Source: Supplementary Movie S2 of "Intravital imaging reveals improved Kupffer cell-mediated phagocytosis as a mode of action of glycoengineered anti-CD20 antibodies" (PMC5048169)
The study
The authors use intravital two-photon imaging of the exposed liver in living mice, with other assays, to ask how anti-CD20 antibodies act on circulating B cells, whether Kupffer cells (liver macrophages) take part, and whether glycoengineering the antibody's Fc portion makes a difference.

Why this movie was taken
It accompanies the comparison of a mouse anti-mouse CD20 antibody (clone 18B12) with its glycoengineered version. Only the glycoengineered antibody, at 0.3 µg, is named for this movie. The mice are MAFIA x CD19cre x RosaRFP x CFP. Labels in the frames: B cells red, Kupffer cells green, hepatocytes blue; the caption says blue shows the liver architecture. Single panel, 120 frames. No clock or scale bar is visible in the frames supplied, and frame interval and scale are not stated. It is unsure whether any frames precede the injection.

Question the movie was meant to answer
How do B cells behave in the liver, and in relation to Kupffer cells, after this dose of glycoengineered anti-CD20?

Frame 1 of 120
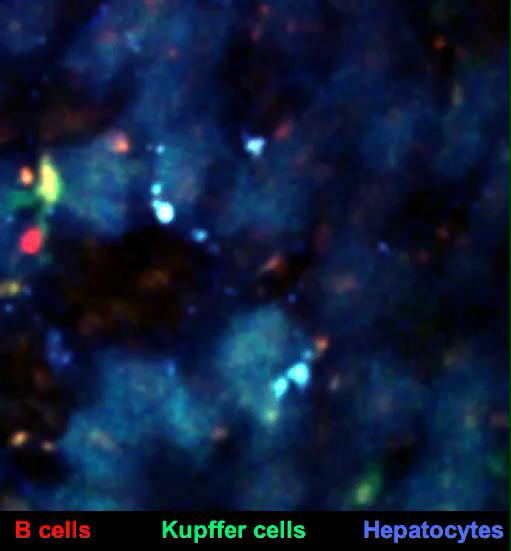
In this patch of living liver, blood percolates through sinusoids between plates of hepatocytes, and Kupffer cells anchored in those channels sample whatever flows past. CFP-bearing hepatocytes form the dim, patchy parenchyma, and the dark gaps between them are vessel lumens or hepatocytes with little CFP. CD19-driven RFP marks B cells, which normally pass through quickly, while the MAFIA reporter (GFP under the Csf1r promoter) marks Kupffer cells.

Anti-CD20 coats B cells and presents its Fc to Kupffer-cell Fcγ receptors, which can drive capture and phagocytosis. In other work, removing Fc fucose strengthens binding to mouse FcγRIV (PMC8156657), so a low dose of glycoengineered antibody might still arrest B cells here.

At the field's edge, one compact, strongly RFP-positive B cell lies beside a Kupffer cell. A smaller body on its other side has far more GFP-channel signal for its RFP than the B cell does, in much the same proportion as granules well away from any Kupffer cell, so it is probably an autofluorescent deposit. The Kupffer cell's brightest part also carries both signals, which could be ingested B-cell material, overlap in depth or autofluorescence. The intense multichannel granules along hepatocyte borders are probably deposits too, so small spots are not safely B cells. One frame shows proximity, not capture, and whether antibody is already present is unknown.

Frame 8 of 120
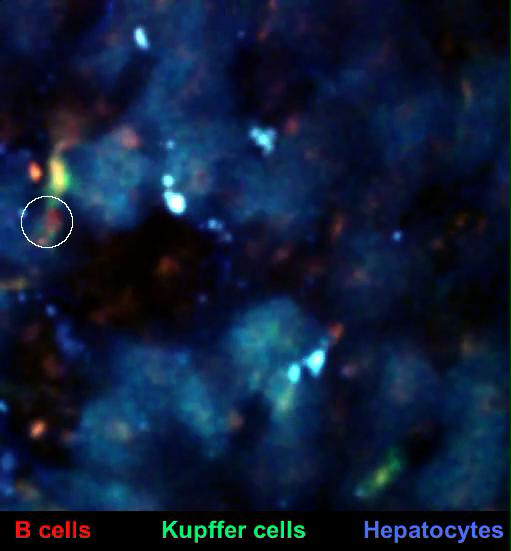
The B cell beside the Kupffer cell now appears to be captured and possibly engulfed. It stays at the same contact instead of being carried off by the blood, and from frame 2 Kupffer-cell GFP forms a crescent along its flank, as a phagocytic cup would. The compact RFP body turns irregular by frame 5, dims sharply at frame 6 and is a faint, mottled remnant among weak GFP by frame 8, when its strong RFP covers only about a third of its first area.

Antibody-bound CD20 engaging Fcγ receptors would drive actin-based wrapping, and the RFP loss could then reflect breakdown of the cell inside the phagosome. RFP variants are often fairly acid-resistant, so acidification alone is a weaker explanation. The Kupffer cell's bright part has nearly its frame 1 size and brightness at frames 6 and 8, and the small deposit next to it is steady, which argues against general bleaching or a whole-field focus change. The B cell could still have slipped locally out of the plane. Closed engulfment isn't resolved, and the unknown frame interval leaves the speed open.

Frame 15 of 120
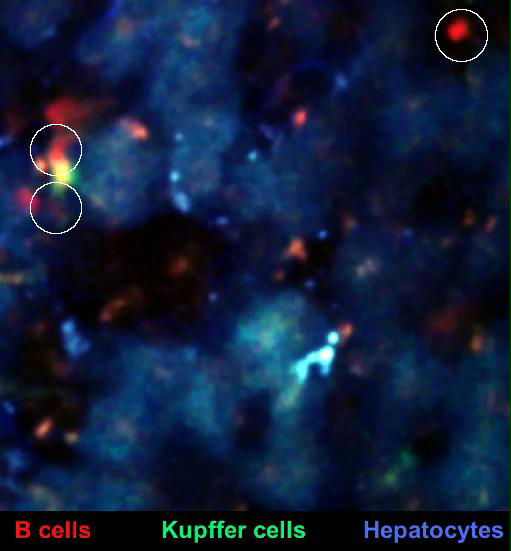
The same Kupffer cell now appears to be collecting a second B cell while a remnant of the first is still detectable at its other end. A diffuse RFP-positive cell is in contact with the free end by frame 12, brightens in frame 14 and reaches down against the GFP-rich body by frame 15, with more RFP just beyond it. Staying in contact for several frames fits antibody tethering CD20 to Fcγ receptors, though slow sinusoidal flow or lodging in a narrow channel could also hold it there.

The first B cell's RFP comes back only in part in frames 10–13, to less than half its first area and much duller, still edged by GFP, and nearly vanishes at frame 15 as another RFP body appears alongside. Some movement in depth must contribute to this flicker. Depth alone explains the lasting loss less well, because the Kupffer cell's own bright part regains its first size in frames 10–11 while the B cell does not. Breakdown after uptake is therefore still possible, and still unproven.

Elsewhere, an RFP-bright B cell appears in frame 14, and one lies farther along in frame 15, either the same cell moving or a new arrival. B cells are therefore still reaching this liver patch.

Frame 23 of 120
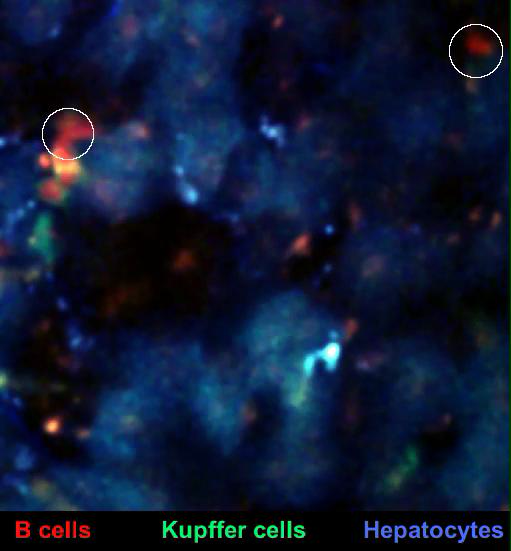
The Kupffer cell keeps hold of the second B cell and appears to be drawing it in. In frame 16 that cell's rounded far end is joined to the GFP-rich body by a narrow RFP neck. By frames 22–23 the neck has shortened and the RFP lies compactly against the Kupffer cell. Antibody-bridged CD20 and Fcγ receptors, with actin pulling on the contact, would explain this, although flow or the B cell's own crawling could also reshape it.

On the opposite side, GFP spreads beside a smaller RFP body in frames 18–20, then becomes a separate-looking patch farther along by frame 23. This is probably a process reaching along the sinusoid, or a neighbouring Kupffer cell entering the plane.

A bright B cell in mid-field, visible only in frame 18, was probably carried through by blood. By contrast, an RFP-positive B cell persists at the far corner with little clear GFP nearby, so lingering alone doesn't prove Kupffer-cell capture. Complete engulfment is still unresolved.

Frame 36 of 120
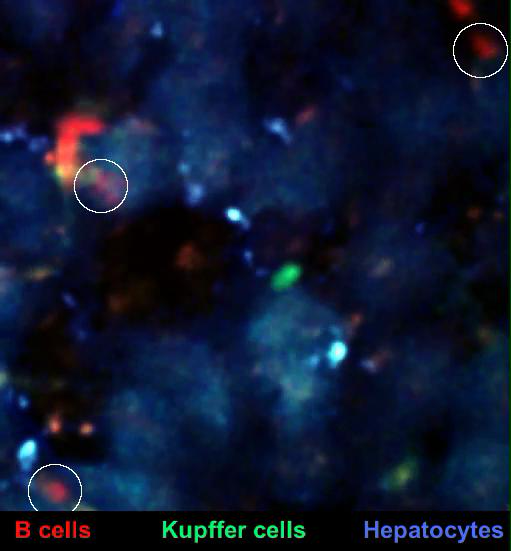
B cells now fall into two groups, those held in the sinusoids and those swept past. At the Kupffer cell, the separate RFP bodies give way by frame 27 to a continuous, bent RFP-rich band that brightens through frame 36, while its GFP shrinks to one end. Several antibody-coated B cells are probably packing against the macrophage, or one is being stretched along it, so my idea of a single cell drawn in compactly is weakened. A fainter RFP body on another flank stands out at frame 27, dims, but stays through frame 36, which fits tethering or partial uptake.

The far-corner B cell remains and another joins it by frame 34. A GFP-positive cell touches it in frame 24 only, probably a passing monocyte, and a faint GFP strand lies below it, so a dim Kupffer process there cannot be excluded. A B cell also stops at the lower corner at frame 30 and stays, without obvious GFP contact. Rounded B cells seen only in frame 34 probably passed in blood.

The separate GFP patch shifts away by frame 27, so it was probably a mobile cell, not a Kupffer process. Brief GFP bodies in frames 34 and 36 may be circulating monocytes, which also express Csf1r.

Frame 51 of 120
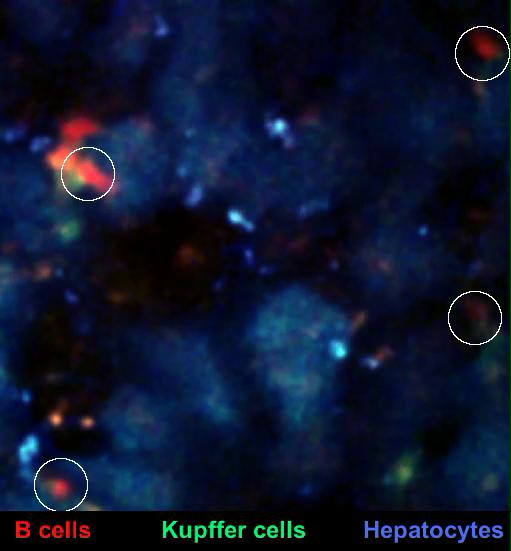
The Kupffer cell now holds a cluster of at least two, probably three, B cells. The bent RFP band resolves into a separate outer body, a middle body overlapping GFP and the formerly faint flank body, which favours several packed cells over one stretched cell. The flank body flashes bright at frames 37, 39 and 41 with dimmer frames between, then is strong and elongated against the GFP from frame 44 to 51. It was therefore probably moving in and out of the focal plane, and its earlier dimness is poor evidence for partial uptake.

Sustained contact fits antibody bridging CD20 to Fcγ receptors, but intact-looking RFP shows no digestion yet. GFP below the cluster brightens at frames 39–41, draws out into a thin strand at 42–45, then shrinks to a small patch by 51, perhaps a retracting process or another Csf1r-positive cell.

Elsewhere, the lower-corner B cell and one far-corner B cell stay put, while the latter's companion is gone by frame 40. A B cell stops at the side margin at frame 39, directly against a GFP patch that is probably part of a second Kupffer cell. It lingers there while its RFP falls to about half by 51, through depth shift or RFP loss. A bright B cell seen only at frame 41 probably passed in blood, so arrest remains selective.

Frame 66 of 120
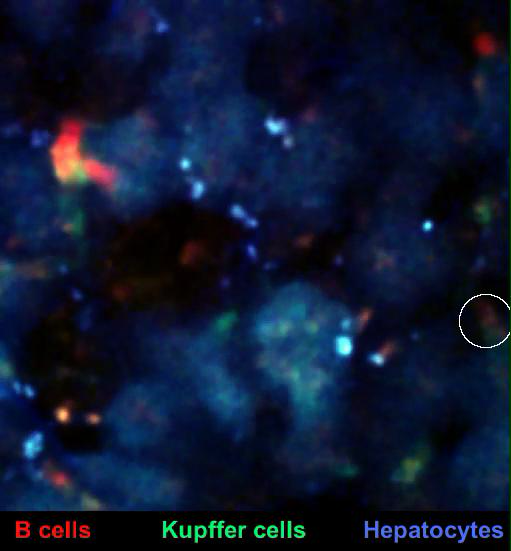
The Kupffer cell keeps its B-cell load without any clear loss. The outer and middle B cells draw together into a continuous RFP band by frames 61–66, while the flank B cell stays attached at the GFP-rich junction. Its RFP dips at frames 53–54 and is back by 55, so this is probably depth or contact-shape change rather than digestion. Stable tethering through antibody and Fcγ receptors fits, but the overlap of RFP and GFP at the junction cannot separate tight apposition from uptake.

GFP below the cluster lengthens toward it in frames 59–63, then fades. This favours a Kupffer process that repeatedly extends or moves through focus. GFP bodies seen in mid-field at frames 63 and 66, but not between, may be passing Csf1r-positive cells, probably monocytes.

The far-corner B cell stays put, and the lower-corner one remains but looks flatter and dimmer at 65–66. The side-margin B cell stays faint with GFP at its end, so a Kupffer contact there is likely. Bright B cells seen only at frames 56 and 65 probably passed in blood, showing that circulating B cells haven't been fully cleared.

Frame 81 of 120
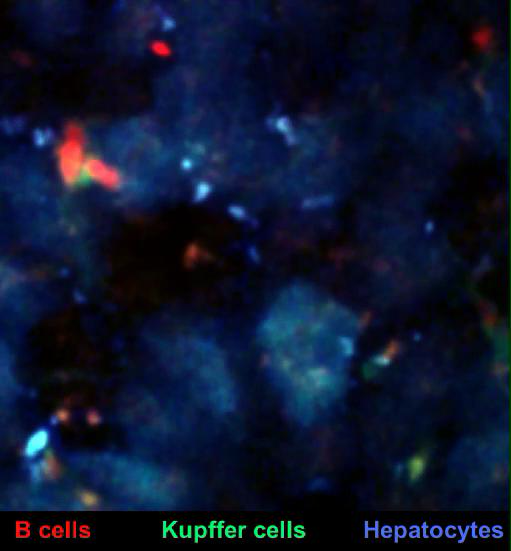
At the side margin, a second B cell stops and then leaves, while the first stays faint against Kupffer-cell GFP. The new RFP-bright cell appears at frame 69 just upstream of the first, touches it through 79 and is gone at frame 80. The first cell's RFP keeps declining as GFP spreads alongside it. One B cell being released while its neighbour stays suggests that holding needs firm contact with the macrophage, with antibody joining CD20 to Fcγ receptors as the likely link. The loss of RFP could be breakdown after uptake or a shift in depth.

The lower-corner B cell loses much of its RFP between frames 64 and 70. A small GFP body first shows nearby at 67, touches the RFP remnant by 73, then shrinks and is hardly visible by 81. The dimming had already begun when it arrived, so capture and digestion by this cell is possible but not shown. What remains is a dull, mixed body resembling one at that site before the B cell came.

The main cluster keeps its B cells strongly RFP-positive, with GFP reduced to a wedge at their junction, so tethering outlasts any visible digestion.

Single bright B cells appear only in frames 71, 79 and 81, at different places, so free B cells still circulate. The one at 79 lies in a dark gap beside hepatocytes, supporting that small gap as a vessel lumen.

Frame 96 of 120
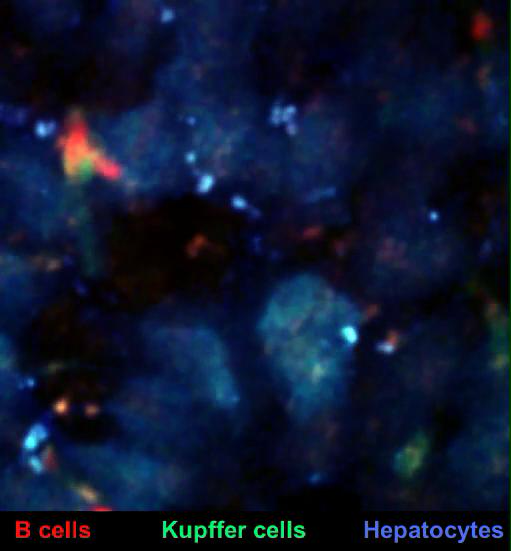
The main Kupffer cell keeps its B cells fixed in place, suggesting a stable antibody-bridged contact rather than slow passage through the sinusoid. All three RFP-positive parts remain through frame 96, but the area of pure RFP is beginning to shrink while RFP and GFP overlap more at the base of the middle B cell. This could be membrane wrapping or early uptake, though a small focus change would look similar. A faint GFP strand persists below the cluster from frame 83, further supporting a Kupffer process lying along the sinusoid.

At the side margin, the second Kupffer cell's GFP forms a stronger column by frames 90–94, while the faint B cell at its tip fades almost to background. Uptake with RFP breakdown is plausible there, but the cell could have detached or moved out of plane. At the lower corner no clear GFP cell remains, only the dull, mixed body, so the fate of that B cell is unknown.

The far-corner B cell stays put. A faint RFP streak at frame 86 was probably a B cell caught in fast flow. The RFP-bright tip of another B cell sits at the lower edge by frame 84 and is still there at 96, so it is probably held just beyond the field.

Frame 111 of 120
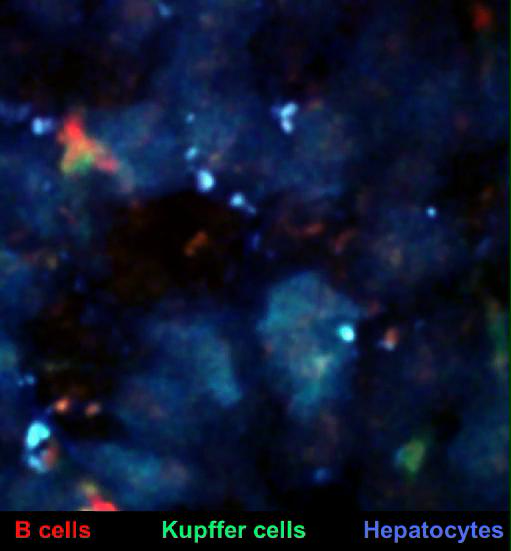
The main Kupffer cell still holds its B cells, but they are losing RFP to a growing zone where RFP and GFP mix. The area of pure RFP falls by roughly half from about frame 95 to 111, while the mixed zone grows by nearly half. The outer B cell keeps a bright core as its band shortens, and the flank cell dims between frames 99 and 106, partly recovers at 109 and is dull again at 111. Progressive wrapping and partial digestion would produce this trend. A fixed autofluorescent deposit keeps its brightness, so general bleaching is unlikely, but the tissue is drifting and the far-corner B cell dims by about a quarter, so part of the loss is probably depth.

At the side margin, the B cell's RFP is close to background while the GFP column stays, compatible with completed uptake or with loss of the cell. The lower corner keeps its dull, mixed body without clear GFP.

The RFP-bright cell at the lower edge comes further into view and stays through frame 111, so it is a held cell brought in by slight tissue drift.

A B cell and a GFP body, probably a monocyte, each appear only at frame 99. The latter crosses the edge of the central dark area, which fits a sinusoid running over or beside it. The far-corner B cell remains above faint GFP.

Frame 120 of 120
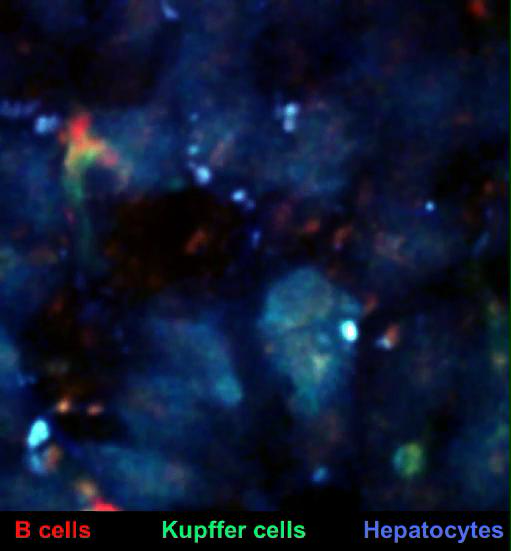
The main Kupffer cell ends the movie with its B cells still in place but with far less pure RFP, now about a quarter of its peak area around frames 37–48. The zone carrying both RFP and GFP has become larger than the pure RFP, and GFP at the junction has widened. The outer B cell keeps a small bright tip and the flank cell is dull. Gradual uptake and breakdown of antibody-coated B cells would explain this better than tethering alone. It is not proof, because tissue drift continues and no closed phagosome is resolved.

GFP runs unbroken from the junction into a thin strand along the edge of the dark central area, clearest at frames 119–120. This strengthens the case for one macrophage with a process lying along the sinusoid, though a slight depth shift could reveal the strand without new extension.

A separate Kupffer cell at the opposite lower edge is rounded at frame 120, with no B cell attached. The lower-edge and far-corner B cells stay put, the latter drifting toward the edge of the field, and no new passing B cell is evident.

A dull RFP-channel rod stays fixed in the central dark area, as it has throughout, so this is probably a CFP-poor hepatocyte rather than an open lumen.

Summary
Kupffer cells sit in the liver's sinusoids and sample passing blood. Antibody on CD20 can link a B cell to their Fcγ receptors, turning brief contact into capture. At frame 1, one RFP-positive B cell lies beside a GFP-positive Kupffer cell; GFP edges it, and most of its RFP is lost from frame 6. Another B cell joins by frames 12–15 and is drawn in through frame 23. By frame 51 the macrophage holds two, probably three, B cells. From about frame 90 to 120 their pure RFP shrinks to about a quarter of its peak area while the mixed RFP-GFP zone grows. Gradual wrapping and digestion fit this, but drift in depth may add to it.

At the side margin, a B cell stops against a second Kupffer cell at frame 39 and fades almost to background by about frame 100. Another lands beside it at frame 69 and is gone at frame 80. Other B cells appear for single frames (18, 41, 56, 65, 71, 79, 81), as expected for blood transit, while a far-corner B cell persists from frame 15 to 120.

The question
Partly. After this dose, some B cells stop in the liver and stay for much of the movie, and several gather on one Kupffer cell (frames 23, 51, 96 and 120). Others still pass through or leave again (18, 56, 71, 80), so arrest is selective. Frames 12–23 best show a B cell joining the Kupffer cell, frames 51–90 lasting contact, and frames 90–120 the loss of RFP into the mixed zone.

Engulfment and digestion are probable but not established, because RFP-GFP overlap could be close apposition. The study's companion movies give a partial comparison, in another mouse strain with other labels. With low-dose rituximab (Movie S4), a bright B cell beside Kupffer cells is seen in one frame only. Before antibody in the GA101 movie (Movie S3), a B cell still sat on a Kupffer cell for over five minutes and then was no longer there. Brief lingering therefore doesn't need antibody, whereas lasting accumulation is more telling. No movie here tests the unmodified form of this antibody, so I can't credit glycoengineering. The uncertain injection time and unknown frame interval rule out a before-after comparison or a capture rate.

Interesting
One Kupffer cell gathers several B cells while another, at the opposite lower edge, gathers none obvious. Capture may depend on local flow or Fcγ-receptor level. I'm fairly sure of the clustering, but not of the cause. Counting captures per cell across many fields, with flow tracing and FcγRIV staining, would test this.

The far-corner B cell stays put above only a faint GFP strand, and keeps its RFP far better than the clustered cells. It may be bound by sinusoidal endothelium, which expresses FcγRIIb in mouse liver (PMC4749959), by a dim Kupffer process, or simply wedged. The persistence is clear; the holder is unknown. Endothelial labelling, deeper z-stacks, FcγRIIb blockade and Kupffer-cell depletion would separate these.

The Kupffer cell away from the cluster is elongated in frames 1 and 23, more compact by 75 and round at frame 120, without an obvious B cell attached. This could be activation, stress from imaging or a different optical slice. I'm moderately sure of the shape change and unsure of its meaning. Volumetric imaging with and without antibody would test it.

